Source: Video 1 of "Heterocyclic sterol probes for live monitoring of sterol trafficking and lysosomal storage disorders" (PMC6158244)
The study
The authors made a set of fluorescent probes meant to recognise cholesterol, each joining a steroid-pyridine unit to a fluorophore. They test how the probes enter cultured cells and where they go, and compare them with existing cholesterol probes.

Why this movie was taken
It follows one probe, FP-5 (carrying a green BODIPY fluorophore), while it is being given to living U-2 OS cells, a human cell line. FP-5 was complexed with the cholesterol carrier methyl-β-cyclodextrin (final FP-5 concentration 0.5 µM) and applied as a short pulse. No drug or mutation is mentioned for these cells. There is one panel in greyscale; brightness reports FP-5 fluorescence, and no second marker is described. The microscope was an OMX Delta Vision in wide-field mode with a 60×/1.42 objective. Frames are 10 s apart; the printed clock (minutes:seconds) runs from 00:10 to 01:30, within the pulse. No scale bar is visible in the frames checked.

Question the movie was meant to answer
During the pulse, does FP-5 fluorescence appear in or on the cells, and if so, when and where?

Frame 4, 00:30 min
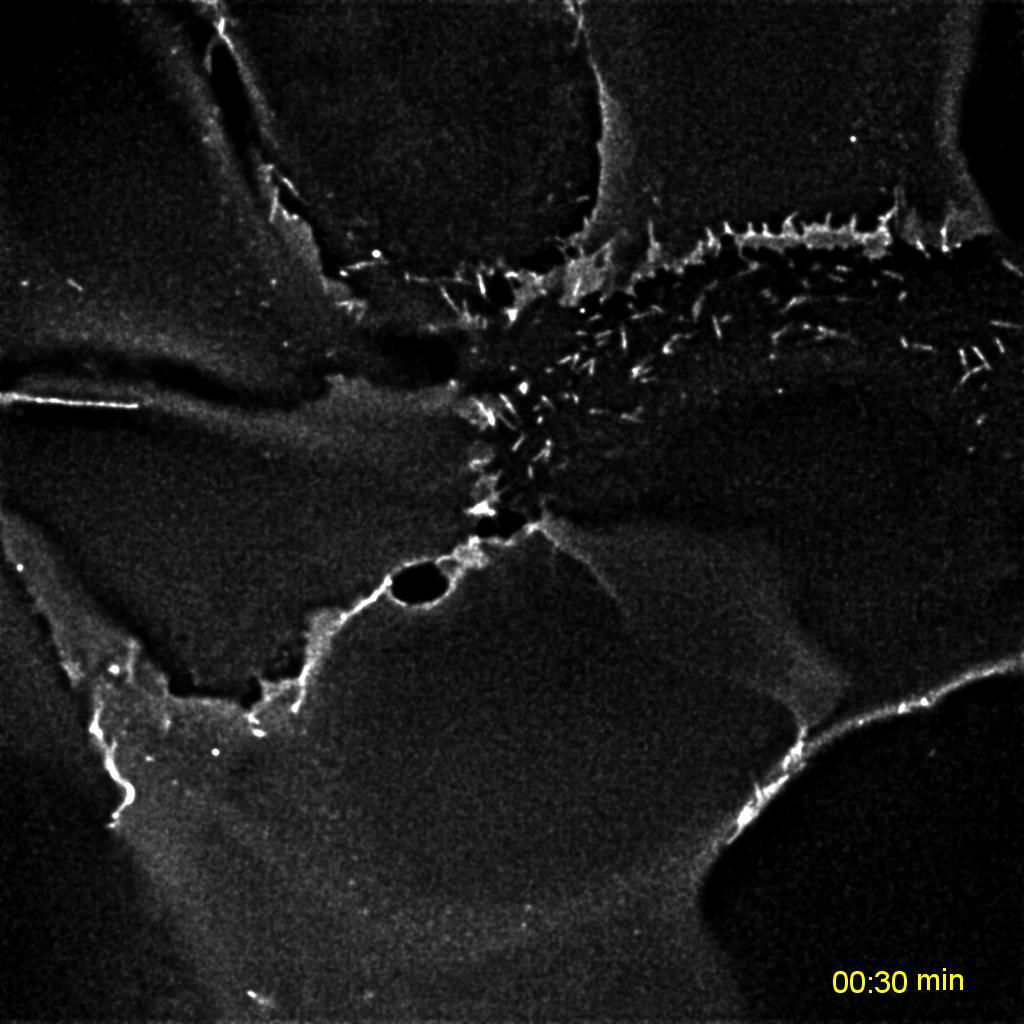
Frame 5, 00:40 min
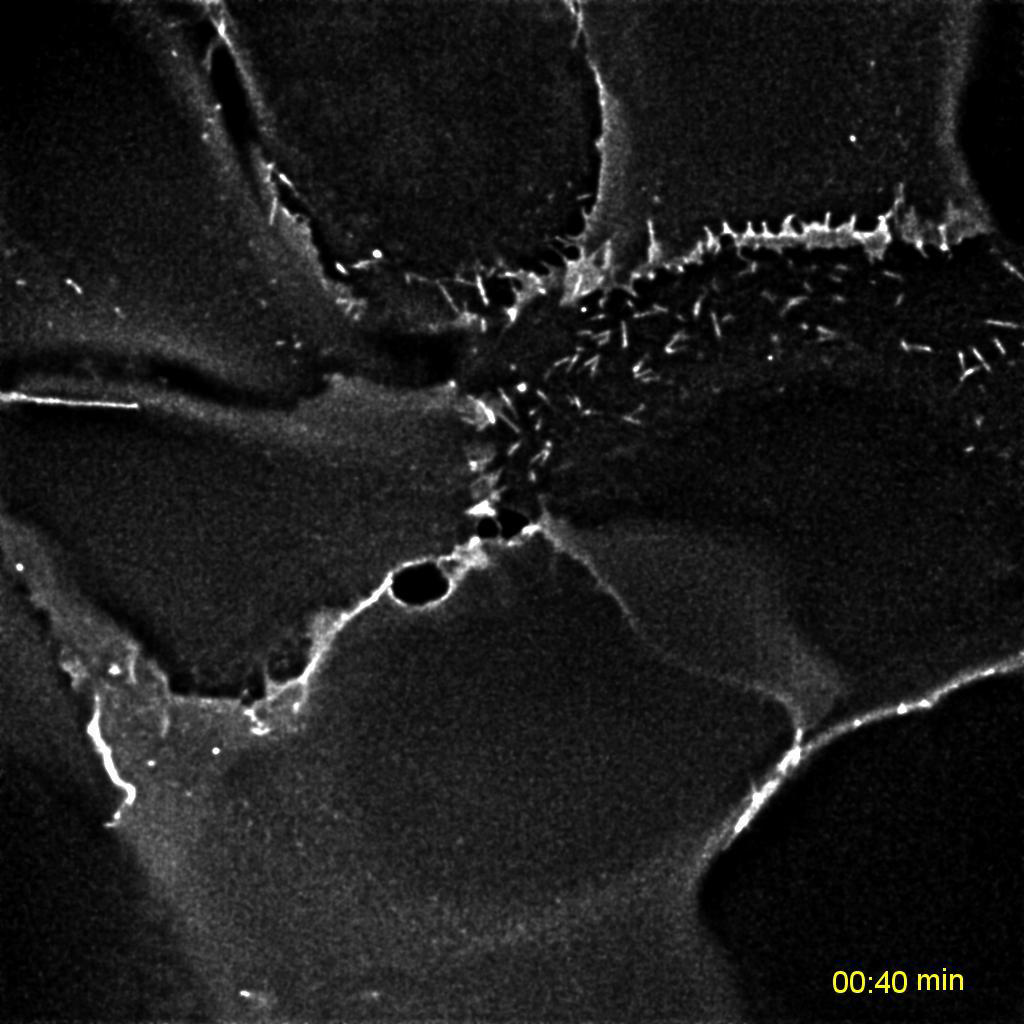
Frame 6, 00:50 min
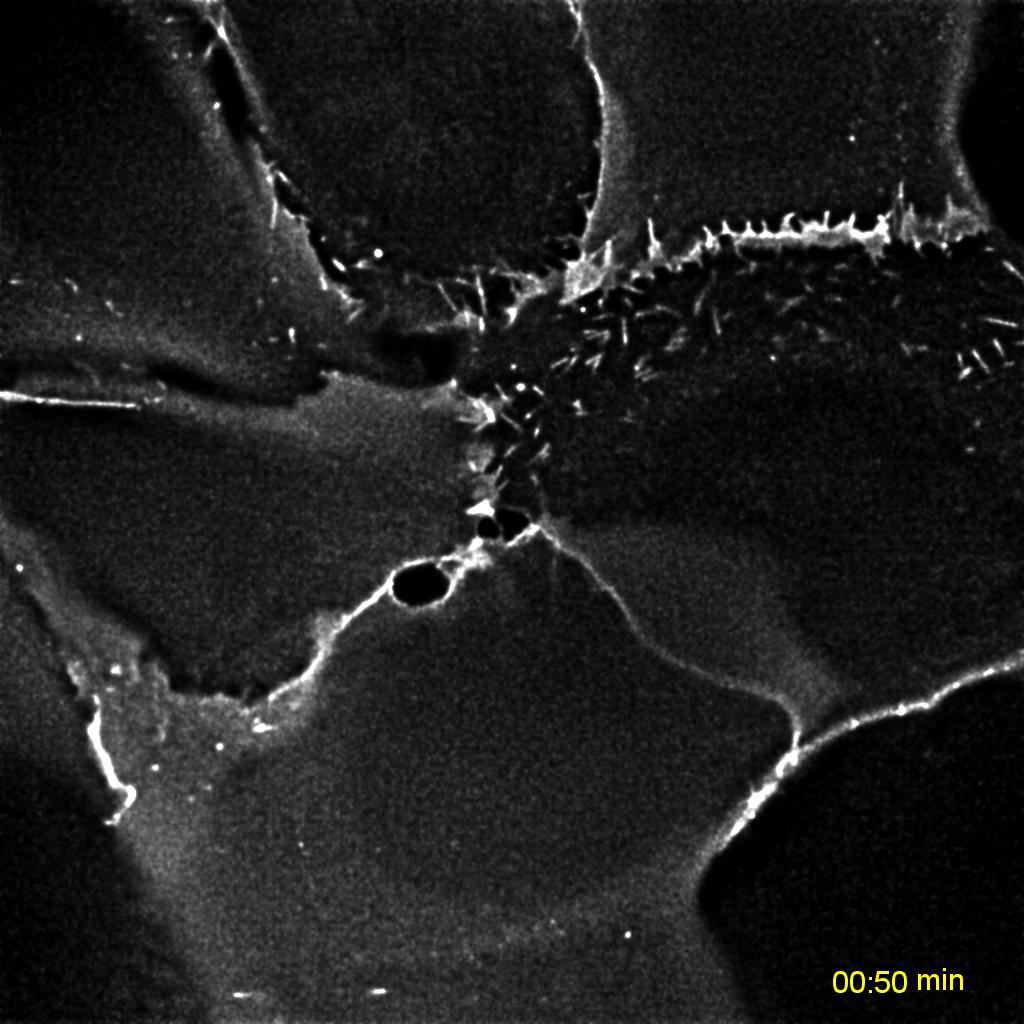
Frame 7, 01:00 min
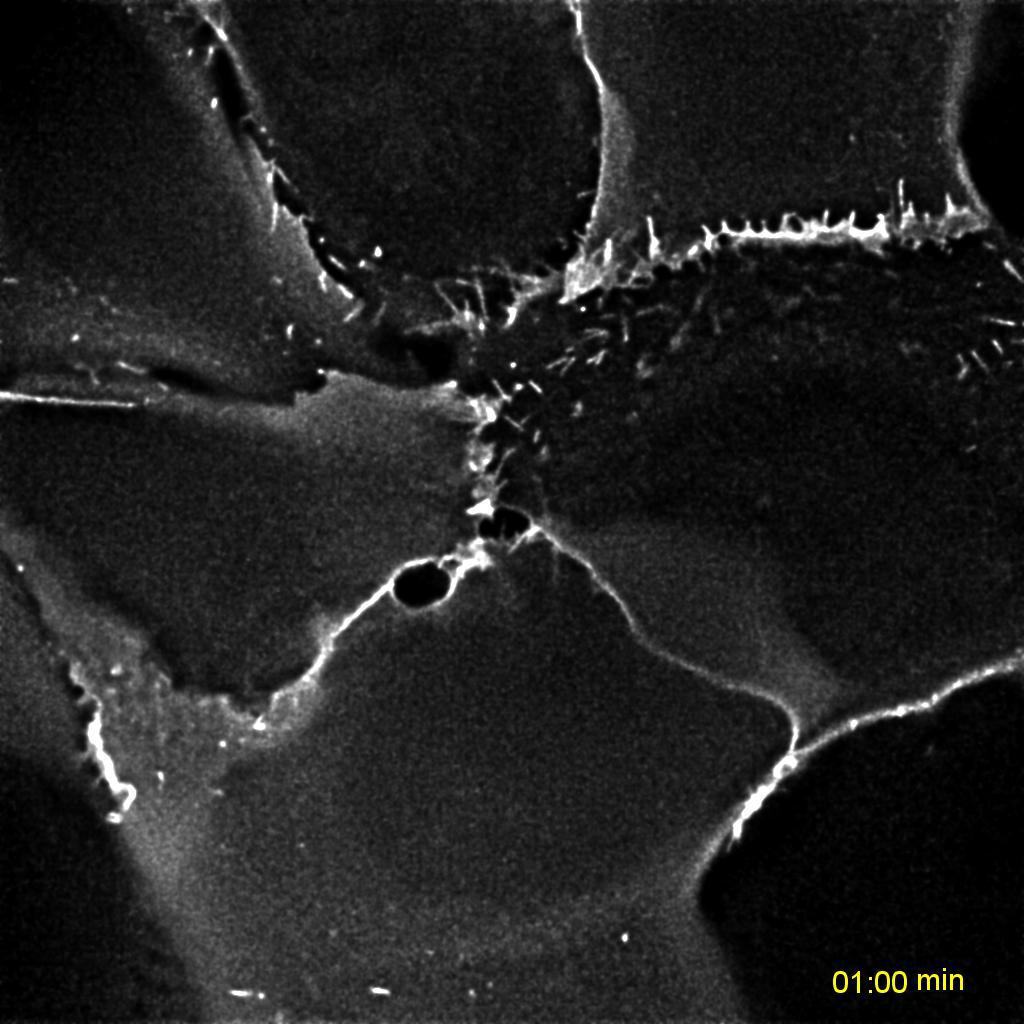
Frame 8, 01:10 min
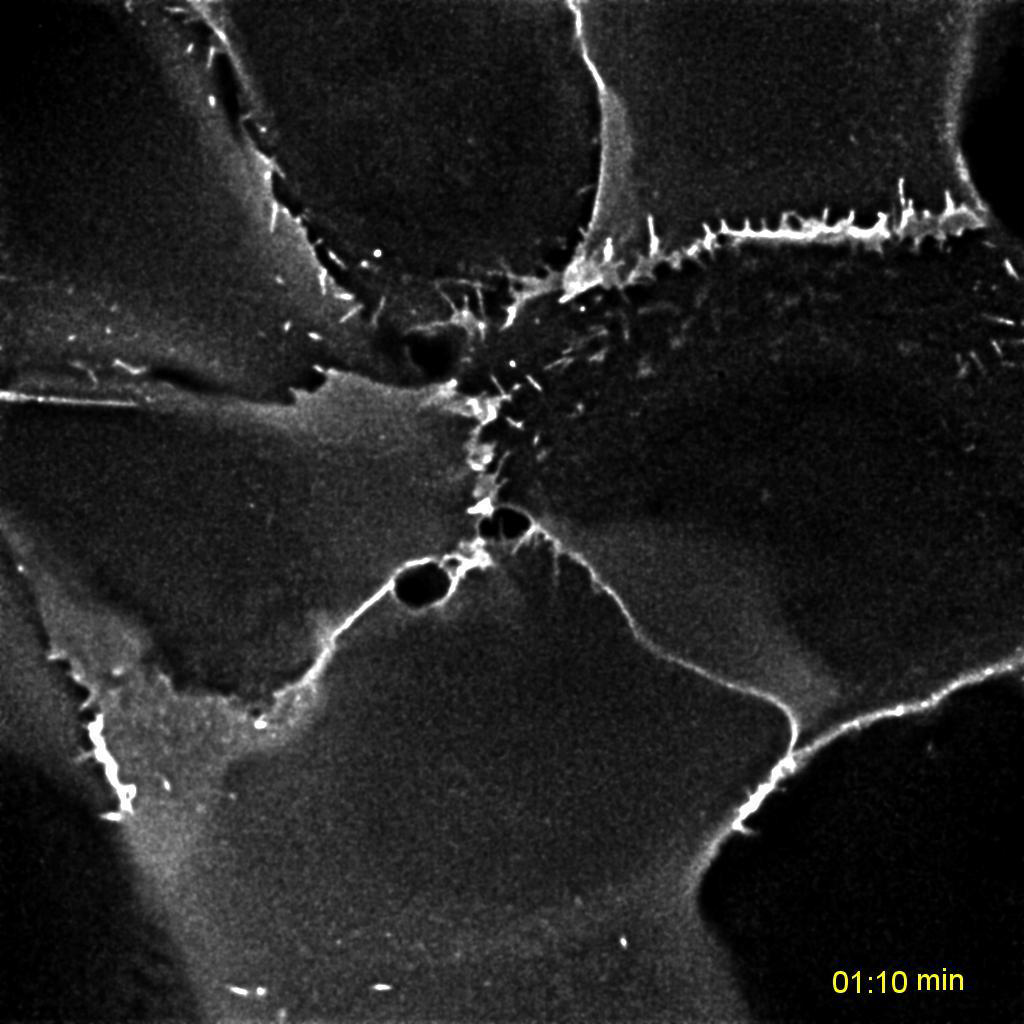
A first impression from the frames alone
A dot changes from nearly still and round to elongated and steadily moving. Seen: the dot barely moves from 30 to 50 s. From about 50-60 s it becomes rod-shaped and travels on a nearly straight course into the cell until 90 s, with its long axis roughly along its path. A second dot nearby drifts another way and fades by 70 s. Inference: the change of shape together with the onset of motion fits an endosome or tubule pulled by a motor, or a small fold captured by retrograde actin flow. If it is a vesicle, it would be the earliest internalised FP-5 in the movie. The earlier notes gave about 4 µm of total travel, but no scale bar is visible.

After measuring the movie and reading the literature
A membrane dot lengthens as it speeds up
While a fluorescent sterol probe was coating living cells, one small bright dot glided about 4 micrometres across a thin part of a cell, sped up and became a short rod, but whether it was a surface fold or a vesicle inside the cell was not tested and cannot be told from this movie.

What is untested comes first. The movie has one plane, one colour and 10 s steps, with no surface quench, marker or inhibitor. It cannot say whether this object is inside the cell or what moves it. The claim kept is about one dot in one movie.

As FP-5 coats these U-2 OS cells, it reveals many dots and rods. The flagged dot lies on a thin lamella beside a bright edge and can be followed from 30 to 90 s. It travels 48 pixels, about 3.9 µm if Movie 1 shares Movie 2's scale. Its path is almost straight, and drift is negligible. It is not parked at first: it moves 5-6 pixels per 10 s, then 8-11. Its aspect ratio rises from 1.2-1.5 to 1.7-2.5, beyond simulated noise, and its axis turns to within 8-15 degrees of its path. The path runs mostly along the edge, so 'into the cell' overstates it.

Shape change with faster motion is not special: 7 of 52 longer tracks show both, though only 2 of 52 on a straight path of over 20 pixels. The other movies give 0 of 2 full repeats; both hold slower objects that lengthen along their path, and Movie 3 has one equally straight runner that stays round.

I narrowly favour a plasma-membrane fold, protrusion or open pit (about 48%) over an internal carrier (about 40%). Rods are common from the start, and 2.4-5.2 µm/min lies in or just above published retrograde flow of 1-5 µm/min. Two measurements weaken that. First, the dot's fitted brightness rose with the membrane, but a second photometry method was looser and only 2 of 35 objects behaved this way, so the test does not mark surface objects. Second, the dot usually outran membrane texture where this could be measured, upstream and in one of three usable path intervals clearly. Later path intervals were uninformative.

The source paper uses Movie 1 only to show plasma-membrane labelling. The figures viewed do not show this dot, and cell images start at 5 min or later. The nearest known result is BODIPY-cholesterol vesicles that move directionally or stretch over a minute (PMC3532368). A later study of this probe reports energy-independent uptake (PMC9012876), so an early dot need not be endocytic.

In sum: a real but somewhat overdescribed single event of an ordinary kind. It does not support 'earliest internalised FP-5'. Surface quenching with fast z-stacks would decide.

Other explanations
1. Internalised tubulo-vesicular carrier or endosome, about 40%. FOR: one straight path, longest of 77 tracks, motion faster than measurable membrane texture, axis near the path, a neighbour also moving. AGAINST: under 0.1 µm/s is slow for sustained microtubule transport (established knowledge), though pauses are hidden at 10 s; present and bright at 30 s; rising flux means it is still gaining probe. Exchange without endocytosis could fill an older vesicle, so even an internal dot need not be newly internalised.
2. Extracellular aggregate or debris carried on the surface, about 8%. FOR: compact, bright; surface cargo moves at similar speed. AGAINST: flux and shape change. The second dot fits better: fitted flux flat (9984, 11167, 10159, 10857, 8402; saturated) while the lamella more than doubles.
3. Different objects linked as one, about 4%. AGAINST: smooth path, no comparably bright neighbour on it. Not excluded at 10 s.
Drift and noise are excluded as causes of the motion and lengthening; focus change may contribute to shape and flux.

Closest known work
Nearest: PMC3532368 (passages opened). BODIPY-cholesterol vesicles in CHO cells tracked at about 1 s; some move directionally, one stretched over about 1 min before fission. Same: a sterol-labelled object that moves directionally or changes shape. Differs: after a chase, accepted vesicles, mean directed speed about 0.006 µm/s. Left as new: only that one such object, of unknown identity, appears in FP-5-labelled U-2 OS within 90 s.
PMC9012876 (passages opened): same probe, renamed Sterolight, same cells; uptake energy-independent and not markedly changed by chlorpromazine. No single-object tracking of the first 90 s in the passages read. Weakens 'early dot means endocytosis'.
PMC2518865 (passages opened): surface virus on HeLa, 2.2 µm/min with actin flow, sometimes switching from diffusive to directed. Different cargo and along protrusions.
PMC6679585 (passages opened): bright membrane spots in worm zygotes were filopodia. Same caveat, different system.
PMC7319585 (passages opened): review; fast endophilin carriers are about 1 µm tubulo-vesicles, prominent at leading edges. Matches size and place, but needs receptor activation; no marker here.

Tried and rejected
Drift: at most 0.4 px per frame from frame 3. Noise in aspect ratio: rejected by simulation. Motion blur: rejected from size and interval. Carriage by membrane texture: upstream windows moved at most about 3 px per frame with control recovered; unmasked path windows uninformative; masked path windows gave (-1,2), (5,1), (1,0) px for frames 4-7 against dot steps of about (2,4), (4,5), (6,8), correlation 0.43-0.56, then no usable match. The (5,1) step is comparable in size to the dot's, so local flow is not excluded in every interval. Camera pattern as source of texture: lamella correlation 0.47-0.77 versus -0.14 to 0.32 over nucleus and outside. Flux as a surface test: first population run gave NaN percentiles; repeated, 2 of 35 objects had CV 0.13 or less, so it cannot be used as a surface marker. Frames 9-10 have 13% and 56% zero pixels; their flux was not used.

